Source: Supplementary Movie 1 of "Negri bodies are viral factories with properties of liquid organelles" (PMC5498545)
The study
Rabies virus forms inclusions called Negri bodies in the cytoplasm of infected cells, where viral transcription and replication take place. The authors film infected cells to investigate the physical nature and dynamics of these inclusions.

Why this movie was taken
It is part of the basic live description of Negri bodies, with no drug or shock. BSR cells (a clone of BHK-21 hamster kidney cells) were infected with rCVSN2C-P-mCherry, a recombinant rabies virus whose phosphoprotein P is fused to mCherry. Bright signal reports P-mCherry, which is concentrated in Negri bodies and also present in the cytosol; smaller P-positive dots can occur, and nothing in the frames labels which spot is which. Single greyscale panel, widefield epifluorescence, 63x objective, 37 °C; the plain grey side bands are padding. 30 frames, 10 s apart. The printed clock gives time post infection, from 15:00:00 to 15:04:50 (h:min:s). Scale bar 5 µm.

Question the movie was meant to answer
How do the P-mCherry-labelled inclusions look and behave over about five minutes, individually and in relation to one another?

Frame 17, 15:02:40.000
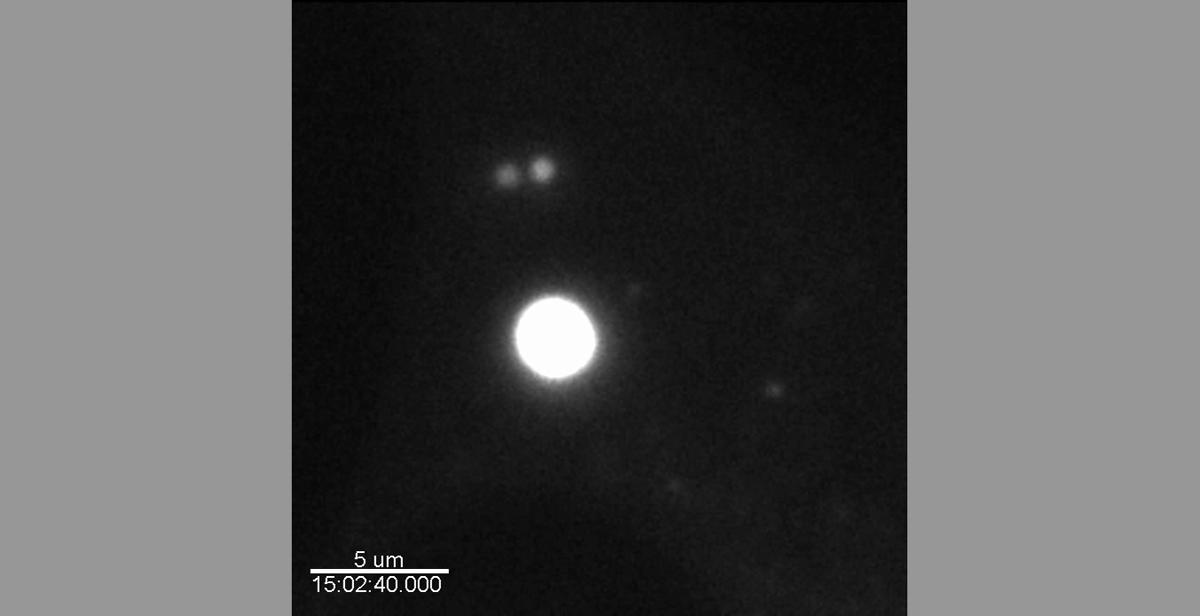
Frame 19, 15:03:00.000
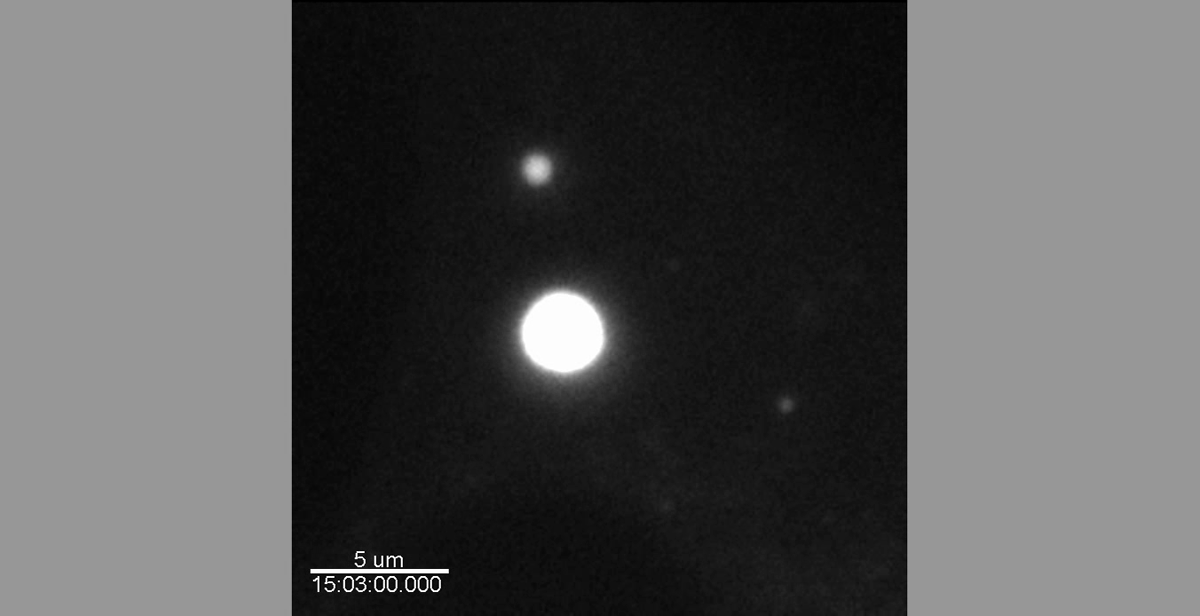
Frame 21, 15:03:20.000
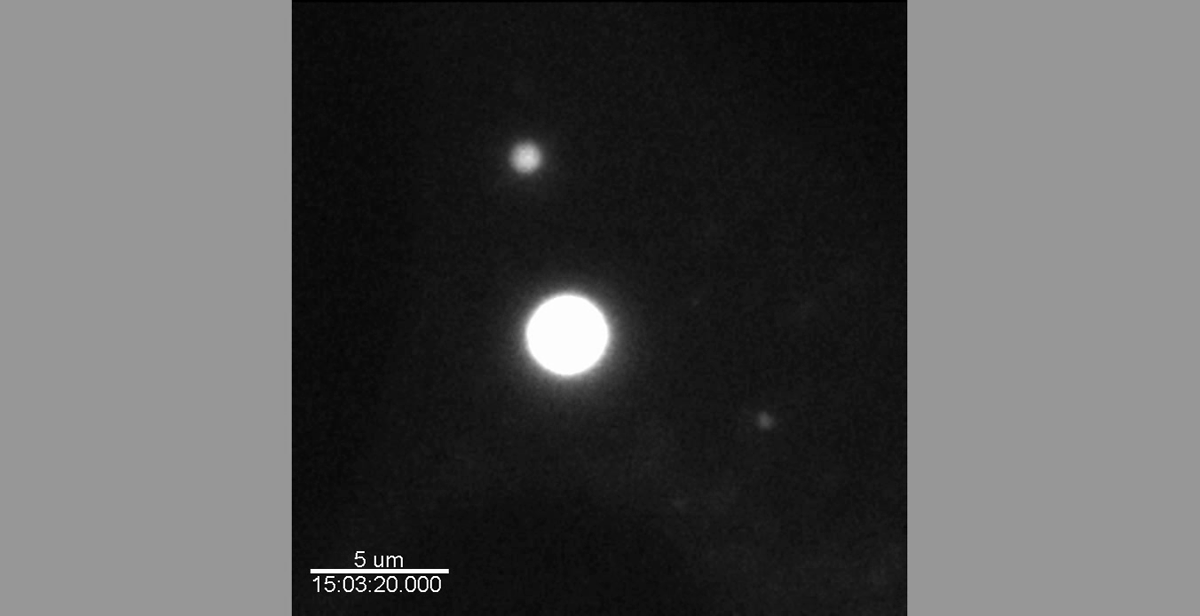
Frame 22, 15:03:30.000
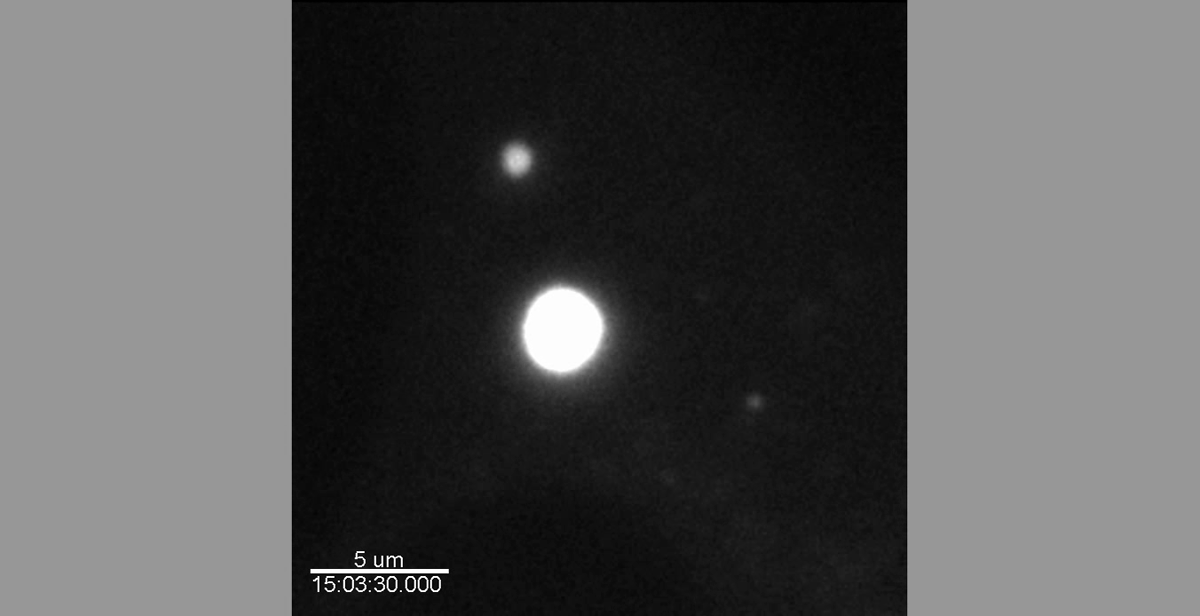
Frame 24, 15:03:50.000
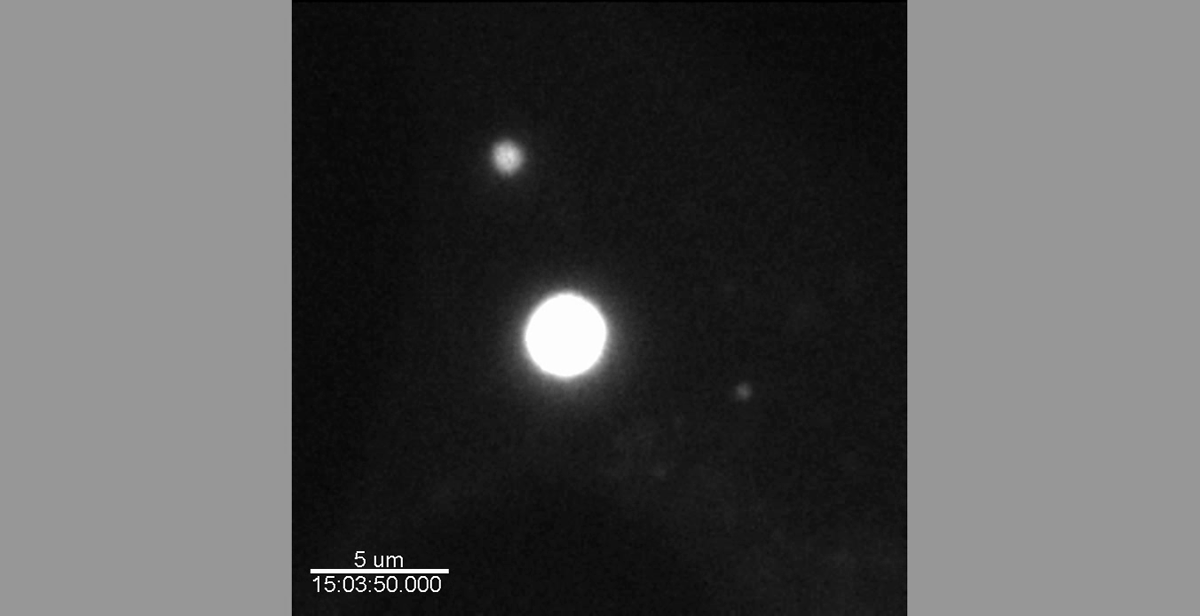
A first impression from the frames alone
Two inclusions apparently coalesce and round up within 10 to 20 s, with the transient long axis turned away from the pre-contact axis. Seen in frames: two centres about 1.3 µm apart at 15:02:40 become one slightly elongated body at 15:02:50 and one round, brighter body by 15:03:00, which stays single to the end. The elongated body points steeply, by roughly 60°, away from the nearly level line joining the pair 10 s earlier. Inference: either the pair rotated quickly as it joined, or the contact happened partly along the depth axis. Rounding of an object of about 1 µm in 20 s or less would put its viscosity-to-surface-tension ratio at no more than roughly 20 s/µm, a liquid-like bound, if this is true fusion. One event at 10 s spacing in one focal plane cannot exclude a stuck pair aligned in depth.

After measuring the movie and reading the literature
Two rabies virus droplets merge and round up
In one filmed cell two small rabies virus factories join into one round, larger droplet within about 20 seconds, as the source paper already shows, and the apparent turn of the long axis at joining is no more than a tumbling pair sampled every 10 seconds could give.

Untested first: no mixing of contents, no depth and no sub-second sampling, so cause and contact geometry remain open. The fusion itself is one event in Movie 1.

Rabies virus builds factories, Negri bodies, in the cytoplasm. If liquid, two that touch should flow together and round up. The first reader saw this and noted that the briefly elongated product pointed away from the line joining its parents.

The event is real. At frame 17 two spots lie 1.27 µm apart on a level axis (9°). At frame 18 there is one body, axial ratio 1.17, pointing at 125°; from frame 19 it is near-round, 1.02-1.11, in 12 of 12 frames. It is brighter and wider than either parent. Fitted light is 1.10-1.14 times the earlier sum, but frame 18 is dim and the large inclusion's apparent area also rises 2.9%, so conservation is only approximate.

Could it be a stuck pair seen end-on? A close pair in Movie 2 stayed visibly double in 10 of 10 sampled frames before merging, and a rigid doublet would look as round as this body in about 3% of random views. Coalescence is by far the better reading, though a small neck or a pair frozen in depth is not excluded.

The turned axis is weak. Its elongation was matched by 1 of 34 single spots. The separate pair had already swung by up to 53° per step; 64° is larger, but the spots were closing. Of three fusions measured, only this one turned strongly; two in Movie 2 turned 14-17° and about 1°.

Rounding was fast in 2 of 3 measured fusions (at most about 20 s) and slow, about 60 s, in 1 of 3. The reader's bound is a fair loose limit for this event, not a constant.

Movie 2 holds four coalescences. Four other opened movies were only glanced at and do not count as negatives.

The paper already uses this event: its text cites Movie 1, and Fig. 2b prints the same frames. Purified rabies P droplets and vesicular stomatitis virus inclusions also fuse.

A leftover lead: in 2 of 5 coalescences the partners stayed close for 80 s or 200 s first; in 3 of 5 they did not. Contact during that wait is unproven.

Verdict: observation confirmed, fusion supported, special rotation not supported, result already in the source paper.

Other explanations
1. Stuck doublet aligned in depth, about 3%. For: a close pair in Movie 2 stayed double for at least 120 s, so persistent pairs occur; single plane only. Against: that pair showed as double in 10 of 10 frames, while this body looks round in 12 of 12. A residual neck below about 0.3 µm, or a doublet frozen along depth, is not excluded.
2. One partner left focus or dissolved, about 2%. For: the large inclusion's area changed 2.9% around then, frame 18 is dim. Against: the product is brighter and wider than any single spot before.
3. Axis at frame 18 is shape or fit noise, about 20%. For: 1 of 34 single spots reached the same AR. Against: about 3 SD above their mean; simulated noise maximum 1.06.
4. Contact partly along depth, about 40% as a contributor alongside tumbling. For: partner amplitudes differ (132 vs 84 at frame 17). Against: amplitude also reflects size; depth never measured.
5. Rotation driven by fusion itself, about 3%. For: 64° exceeds every earlier step (maximum 53°). Against: 0 of 2 measured events in Movie 2 show it.

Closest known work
PMC5498545 (source; opened): nearest; same event and conclusion. Left as new: only numbers (axis, AR, intensity) and the close pairing before fusion.
PMC9767369 (opened): purified rabies P droplets fuse and relax to a sphere; in vitro.
PMC6123442 (opened): VSV inclusions fuse within minutes, and divide; related virus, 30 s sampling.
PMC7835873 (opened): review; rabies, VSV and measles inclusions fuse and relax to a larger sphere.
PMC8514506 (abstract only): fusion dynamics and shear relaxation in purified condensates.
PMC11788481 (abstract only): simulated arrest of droplet coalescence; a lead for delayed fusion.

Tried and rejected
Two-spot model of the merged body: tied with one ellipse at frame 18 (41015 vs 41163, so it does not decide that frame), worse in 12 of 12 later frames. Repeated frames: rejected. Strict intensity conservation: not shown, ratio 1.10-1.14 with a concurrent 2.9% area shift. Fusion-driven rotation: 1 of 3 events, rejected as a general feature. A single rounding time for Negri bodies: rejected, fast in 2 and slow in 1 of 3. My first count of three fusions in Movie 2 was short by one (frames 229-233).

